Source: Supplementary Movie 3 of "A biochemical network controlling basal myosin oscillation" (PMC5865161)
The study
The authors film the basal side of the follicle cells, the epithelium around the Drosophila egg chamber, in dissected ovaries kept in culture medium. They study how non-muscle myosin II (Myo-II) and its regulators behave there over time.

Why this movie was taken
It follows myosin-binding subunit (MBS), the regulatory subunit of myosin phosphatase, together with Myo-II in a representative wild-type cell; no drug or perturbation. MBS-GFP is green and MyoII-mCherry (tagged regulatory light chain) is red; brightness reports the local amount of each protein, not its activity. Three panels show the same field: left, merge; middle, MBS alone in grey; right, Myo-II alone in grey. Confocal imaging, with a focal plane about 1 µm beneath the basal surface. One frame every 0.5 min, 31 frames, printed clock from 0' to 15'. Scale bar 5 µm. A dashed yellow square in the first merge frame is not explained for this movie; in a similar figure such a square marks a local medial region that was measured.

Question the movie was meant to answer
Do the amount and distribution of MBS and Myo-II at the basal surface change over time, and if so, how are they related in space and time?

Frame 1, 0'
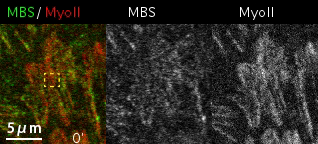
The follicle cells line the egg chamber, and near their basal surface each one carries a sheet of roughly parallel actin bundles anchored to the extracellular matrix. Non-muscle myosin II pulls on these bundles, and the resulting tension helps constrain the chamber's shape as it grows. Rho kinase promotes contraction by phosphorylating the myosin regulatory light chain; myosin phosphatase, brought to myosin by MBS, removes that phosphate and favours filament disassembly. In other work on mid-oogenesis follicle cells, basal Myo-II rises and falls with a period of several minutes, so the experiment asks whether MBS also comes and goes, and whether it does so with myosin, behind it, or elsewhere.

At the start, the central cell already holds substantial basal Myo-II, both as elongated, mostly aligned bundles and as a more diffuse medial pool, so its contractile network is at least partly assembled. MBS is fainter and more granular across the same cell, but it picks out some of the same bundles, most clearly a long fibre beside the central cell and short ones in a neighbour. The phosphatase subunit is therefore probably docked on part of the myosin. One frame cannot tell whether either protein is rising or falling, and MBS abundance does not report phosphatase activity.

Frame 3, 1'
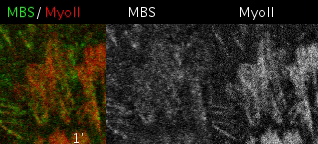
The neighbour beside the central cell is rapidly loading Myo-II onto its basal cortex. At 0' its myosin lay mostly along a long fibre and in one patch at the end. By 0.5' that patch had strengthened, and by 1' myosin fills a broad medial area. Growth within a minute suggests that existing myosin is being phosphorylated and assembled into filaments on actin already in place, probably through Rho kinase, rather than newly synthesised. The central cell keeps its Myo-II at a similar level, with its medial network somewhat more filled in, while thin fibres in the cell on the opposite side fade. Such differing changes argue against a simple focus shift and suggest each cell runs its own cycle.

MBS has not risen to match in the loading neighbour: its signal on the long fibre is weaker and less continuous than at 0'. MBS is also visible between the two cells' myosin-rich areas, where Myo-II is sparse. Myosin may therefore be accumulating ahead of the phosphatase subunit, but one minute cannot establish a lag.

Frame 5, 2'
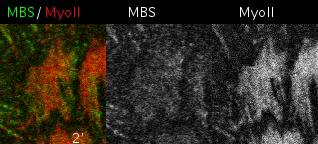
The central cell is now building up its basal contractile network. Between 1' and 2' its Myo-II strengthens and merges from separate streaks into a nearly continuous medial sheet, leaving narrow myosin-poor slits between some bundles. The adjacent neighbour, which began loading earlier, also fills in along its length, so the two cells' assembly phases overlap. Myosin filaments are probably being added across many parallel actin bundles at once. Contraction could also concentrate them, but the myosin-rich area does not clearly shrink, so recruitment fits better.

MBS changes far less. It forms a faint, granular haze over much of the central cell's myosin domain, slightly stronger along the edge facing the neighbour, and a darker gap now separates the two cells in both channels. MBS therefore shares the broad basal region with myosin, but its amount has not risen in proportion. This fits myosin loading ahead of the phosphatase subunit, though a lag requires a later MBS rise.

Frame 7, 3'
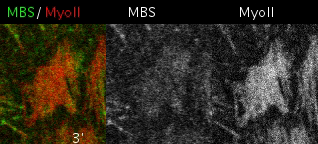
The central cell makes its largest gain of this rise while the neighbour starts to unload its basal myosin network. Between 2' and 3' the central cell's medial Myo-II climbs by roughly a third or more and becomes a dense sheet, filling in especially toward the side away from the neighbour. In the neighbour, Myo-II was a broad, continuous sheet at 2'; it thins at 2.5', and by 3' mainly separate parallel streaks remain, with dark gaps between them. The tissue slips sideways by almost a micrometre at this moment and carries part of the neighbour out of view, but the same patch of that cell has also lost about a quarter of its signal. Diffuse myosin seems to leave first, probably as filaments lose phosphorylation and disassemble, while myosin persists along the actin bundles. The cell below also dims, so neighbouring cells are out of step.

MBS does not surge as the neighbour's myosin falls: it stays faint along the remaining streaks, so it makes up a larger share of what is left. Resident phosphatase, or falling Rho kinase activity, may be enough. In the central cell MBS remains a weak haze, strongest near one end beside the densest myosin, and has risen only slightly against the large myosin gain.

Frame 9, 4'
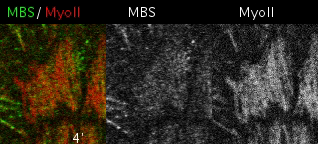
The central cell peaks at about 3' to 3.5' and has begun to loosen its basal myosin network. Its dense medial Myo-II sheet loses nearly a fifth of its brightness by 4' and becomes uneven, with streaks showing through, while its footprint stays broad. Some filaments are therefore probably coming off actin bundles. The neighbour behaves differently along its length: its upper part stays depleted after the fall at 3', while toward its lower end separated streaks thicken and partly merge again. Myosin can thus leave one part of a cell's basal network while another part reloads.

MBS becomes more granular at the upper end of the central cell on the side facing the neighbour, where bright puncta appear by 3.5' and persist beside the densest myosin. This may be early local phosphatase recruitment as myosin starts to fall. Across the rest of the cell the weak MBS haze holds or edges up while myosin drops, so the phosphatase subunit outlasts the myosin peak. In the cell on the opposite side, MBS sharpens along short fibres that carry little Myo-II, so its fibre association does not simply scale with myosin abundance.

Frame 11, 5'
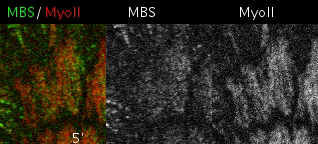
The central cell has moved from loosening its basal myosin network to clear disassembly. Its near-continuous Myo-II sheet dims by 4.5' and by 5' has split into separate streaks, with the greatest loss in the half away from the neighbour. The streaks still span much the same area, so filaments are probably leaving between and along actin bundles that stay anchored, rather than the network contracting into a smaller patch. The neighbour keeps much of its myosin, and the cell below gains brighter patches by 5', which argues against bleaching or a uniform focus change.

MBS in the central cell slips only slightly from its level at 4' while myosin falls by close to a third, so phosphatase subunit per myosin rises. The bright puncta at its upper end give way to a diffuse MBS band down the neighbour-facing side, where myosin also persists best. MBS thus now overlaps the remaining myosin more evenly. That fits phosphatase acting during disassembly, but a falling Rho kinase input would look similar, and MBS-rich myosin is not the first to go.

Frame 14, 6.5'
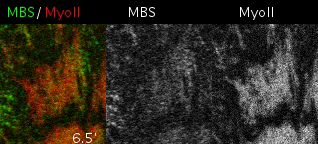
The central cell is rebuilding its basal contractile network, most strongly in the half away from the neighbour. Its Myo-II is still split into streaks at 5.5', the low point of the fall, begins filling the gaps at 6' and by 6.5' forms a dense sheet in the half that had lost most. Meanwhile the neighbour-facing edge keeps thinning to a few fibres separated by dark slits. Renewed filament assembly is probably the main driver, though contraction may also be gathering myosin medially.

MBS shows little overall rise, but stays strongest at the upper end and along that thinning edge, partly on the remaining fibres. At the edge myosin is thus lost where MBS is rich, and it is gained most in the half where MBS is sparse, as local phosphatase action would predict, though activity is not measured and the middle of the cell, with intermediate MBS, also reloads. The cell below loads myosin strongly with only a faint MBS haze, slightly ahead of the central cell. A second sideways slip of the tissue between 6' and 6.5' pushes more of the neighbour out of view, so the apparent thinning there cannot be read as unloading alone.

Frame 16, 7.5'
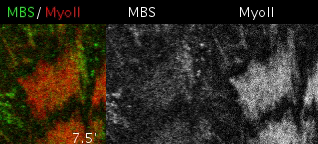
The central cell consolidates its basal contractile network into a second peak. Its Myo-II fills the remaining gaps by 7' and forms an almost uniform medial sheet by 7.5', while the upper end keeps dimming and the fibres facing the neighbour fade further. The sheet does not shrink: it also spreads at the edge away from the neighbour. Filament assembly in the middle and far half and loss at the neighbour-facing edge therefore fit better than contraction of the whole network. The neighbour's visible part forms a denser, sharper-edged patch toward its lower end.

Medial MBS is slightly brighter than before the reload, a change of about a tenth against a myosin increase of well over half, so it follows the sheet only weakly. It stays concentrated in the band along the upper, neighbour-facing edge, now poor in myosin, and several MBS puncta appear in the myosin-poor space beyond it. The small patch beside the cell below likewise loses Myo-II while its MBS persists. This strengthens the spatial mismatch noted at 6.5' and suggests locally retained phosphatase may help clear myosin there, though MBS could simply remain on actin after myosin leaves.

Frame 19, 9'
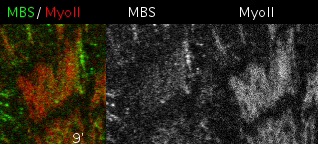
The central cell passes its second peak and begins taking its basal contractile network apart again. Its Myo-II sheet stays nearly uniform through 8'; by 8.5' a notch deepens in its upper margin, and by 9' the middle has lost about a quarter of its signal and split into two lobes, the denser one running along the bundles on the neighbour-facing side. The lower margin barely moves, so filament loss between bundles fits better than contraction into a smaller patch. The cell below is already thinning at 8' and is streaky by 9', about a minute ahead, and the neighbour thins too, so these cells are now briefly falling together.

Medial MBS does not fall with the myosin: its weak haze in the thinning middle stays as bright as at the peak, so phosphatase subunit per myosin rises, as in the fall after 3.5'. Along the neighbour-facing edge MBS sharpens from a diffuse band into a bright, beaded line beside the remaining dense myosin. MBS-bearing fibres in the far-side cell do not sharpen further at 9', so a focus shift is unlikely to explain all of this. The densest myosin now lies beside this line, so rich MBS does not simply clear the myosin next to it.

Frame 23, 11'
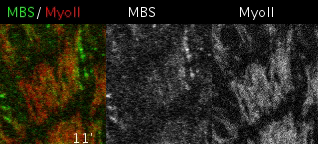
The central cell completes its second unloading and by 11' is already beginning to refill its basal contractile network. Its Myo-II dims through 10', then dark slits open between the lobes and along the side away from the neighbour, leaving separate streaks at 10.5', the low point, when the medial signal is little more than half its peak. By 11' the streaks have brightened again although the slits remain open. The outer footprint hardly changes, so myosin probably leaves and returns between bundles within a lasting outline. The cell below turns around slightly earlier, reloading a dense patch by 11', so the shared fall at 9' was brief. Myo-II also outlines dark centres in the cells on the far side by 11', perhaps peripheral fibres or a slight change in focal depth.

MBS stays on the neighbour-facing edge as a beaded line, strongest near 9.5'. Its lower part resolves into two strands: an inner one along the margin of the cell's myosin, and an outer one in the myosin-poor gap that breaks into puncta by 11'. The medial haze fades modestly by 10.5', about a minute behind the main myosin loss, with no surge during it. The slits open both near this MBS-rich edge and on the MBS-poor far side, so local MBS abundance alone does not predict where myosin is lost.

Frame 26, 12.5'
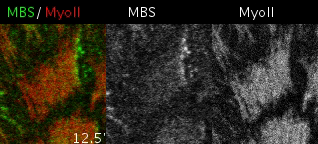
The central cell is rebuilding its basal contractile network for a third time. The slits between its myosin lobes narrow by 11.5', are largely filled by 12', and by 12.5' Myo-II forms a dense medial sheet, with one slit left near the far-side lower margin. The footprint barely changes, so filaments are probably being added within the same outline. Peaks near 3' to 3.5', 7' to 7.5' and now suggest a rhythm of roughly 4 to 5 minutes, with only partial unloading between peaks. The cell below loads further and peaks at nearly the same time, while myosin thins around the lower far-side cell.

MBS becomes a clearer haze matching the myosin domain in the cell below and strengthens as that myosin loads, but rises little, if at all, in the central cell. Medial MBS can therefore accompany myosin loading, rather than appear only during loss. The bright edge line persists: its inner strand becomes more continuous along the margin of the central cell's myosin, while the lower puncta remain a separate cluster in the gap beyond it. This pool seems largely uncoupled from the medial myosin cycle.

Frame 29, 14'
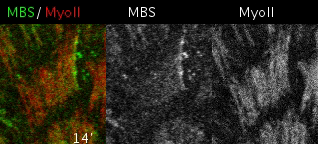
The central cell has left its third peak and is again unloading its basal contractile network. Its Myo-II sheet starts separating into lobes at 13', then dims and turns streaky through 13.5' and 14', with slits running along the bundles while the overall footprint holds. The loss is about a fifth by 14'. Myosin filaments are therefore probably disassembling between and along actin bundles, as in the earlier falls. The cell below falls over the same minute and a half and loses more, its dense patch dimming from 13' and splitting by 14'. The neighbour's visible part stays loaded and fills in, so bleaching does not explain the losses, although sharper thin fibres in both channels at 14' allow a slight focus shift.

MBS does not fall in step: its medial haze persists in both unloading cells, in the central cell mostly toward the neighbour-facing side, so phosphatase subunit per myosin rises. In the cell below, MBS holds near its highest level through 14' while about a third of the myosin signal goes. This fits medial MBS accompanying loading and outlasting myosin by a minute or so. The beaded edge line persists through another cycle, supporting a separate, stable pool.

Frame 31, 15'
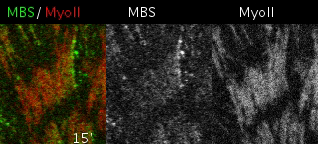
The central cell stops unloading and partly refills its basal contractile network: between 14' and 15' Myo-II closes much of the gap between its middle lobes, leaving a slit toward the far-side lower margin. The fall at 14' was therefore shallower than the two before it, and this may be the start of a fourth rise, though the movie ends too early to tell. The cell below keeps disassembling, its myosin splitting into dimmer streaks, while the neighbour's patch keeps about the same amount of myosin, so the cells are again out of step.

MBS in the cell below begins to fade and turns patchy, later and less than its myosin, while its haze in the central cell still covers the myosin domain at about the same level. Medial MBS thus probably rises and falls weakly with myosin, trailing it by about a minute or less. The edge line stays in place, still beaded, and remains largely independent of the medial cycle.

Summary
Each follicle cell repeatedly loads and partly unloads Myo-II on basal actin bundles, probably as Rho kinase promotes filament assembly and myosin phosphatase opposes it. The central cell begins with streaks and a diffuse medial pool (0'), fills into a dense sheet by 3' to 3.5', unloads to a low point near 5.5', peaks again at 7' to 7.5', unloads to 10.5', peaks a third time near 12' to 12.5', dips shallowly at 14' and partly refills by 15'. The cycle takes about 4 to 5 minutes, and medial myosin roughly halves from a full peak to a trough. The myosin footprint shifts away from the neighbour by about a micrometre up to 7.5' and then mostly holds, so filament turnover fits better than wholesale contraction. The neighbour and the cell below run their own timing; the cell below goes from clearly out of step (4' to 5') to nearly in step (7', 12.5') with the central cell, which argues against bleaching or a uniform focus change. Medial MBS is a much fainter haze over the myosin domain. A second MBS pool builds along the central cell's neighbour-facing edge, becomes a beaded line by 9' and persists to 15'.

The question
Yes for Myo-II, and more weakly for MBS. Myo-II amount and distribution clearly change (compare 0', 3', 10.5', 12.5' and 15'). Medial MBS overlaps the myosin domain and varies with it in time, but by only about a tenth in the central cell while myosin varies about twofold. It follows myosin by about 0.5 to 1 minute, one or two frames: the haze is strongest at 4' and at 8' to 9', just after the myosin peaks, and in the cell below it stays high at 13' to 14' while myosin falls. Another wild-type cell in the same study shows a similar short delay, which a simple leak of one fluorophore into the other channel would not produce. The delay is close to the sampling interval and rests on a few cells and cycles. Phosphatase subunit arriving with myosin and outlasting it would suit a delayed negative feedback, but activity is not shown. Edge MBS is largely independent of the cycle.

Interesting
First, the beaded MBS line runs along the margin of the central cell's myosin, with a row of puncta in the myosin-poor gap beyond it, and it outlasts the cycles (11', 15'). It could be phosphatase held at a cell edge or adhesion, perhaps through another binding partner. I am confident of the line, but unsure of its site; no comparable line was obvious in the other wild-type cell. Co-imaging membrane, integrin and the catalytic subunit, with z-stacks to exclude focus shifts, would test this.

Second, Myo-II unloads by opening slits between bundles within a lasting outline. The actin there need not be a fixed scaffold: in other work basal F-actin oscillates with similar amplitude and period to myosin (PMC4759631), so bundles may thin and refill with it. I am confident of the slits, not of what actin does; live F-actin imaging with Myo-II photobleaching recovery could separate these.

Third, neighbouring cells keep different but possibly related timing: the cell below tends to lead the central cell by about a minute, yet at 15' one unloads while the other refills. Published work reports non-synchronous contractions (PMC7961075) and a model in which each cell oscillates on its own (PMC4759631), but mechanical influence between neighbours is possible. Cross-correlating many cell pairs, then locally activating Rho in one cell, could distinguish these.

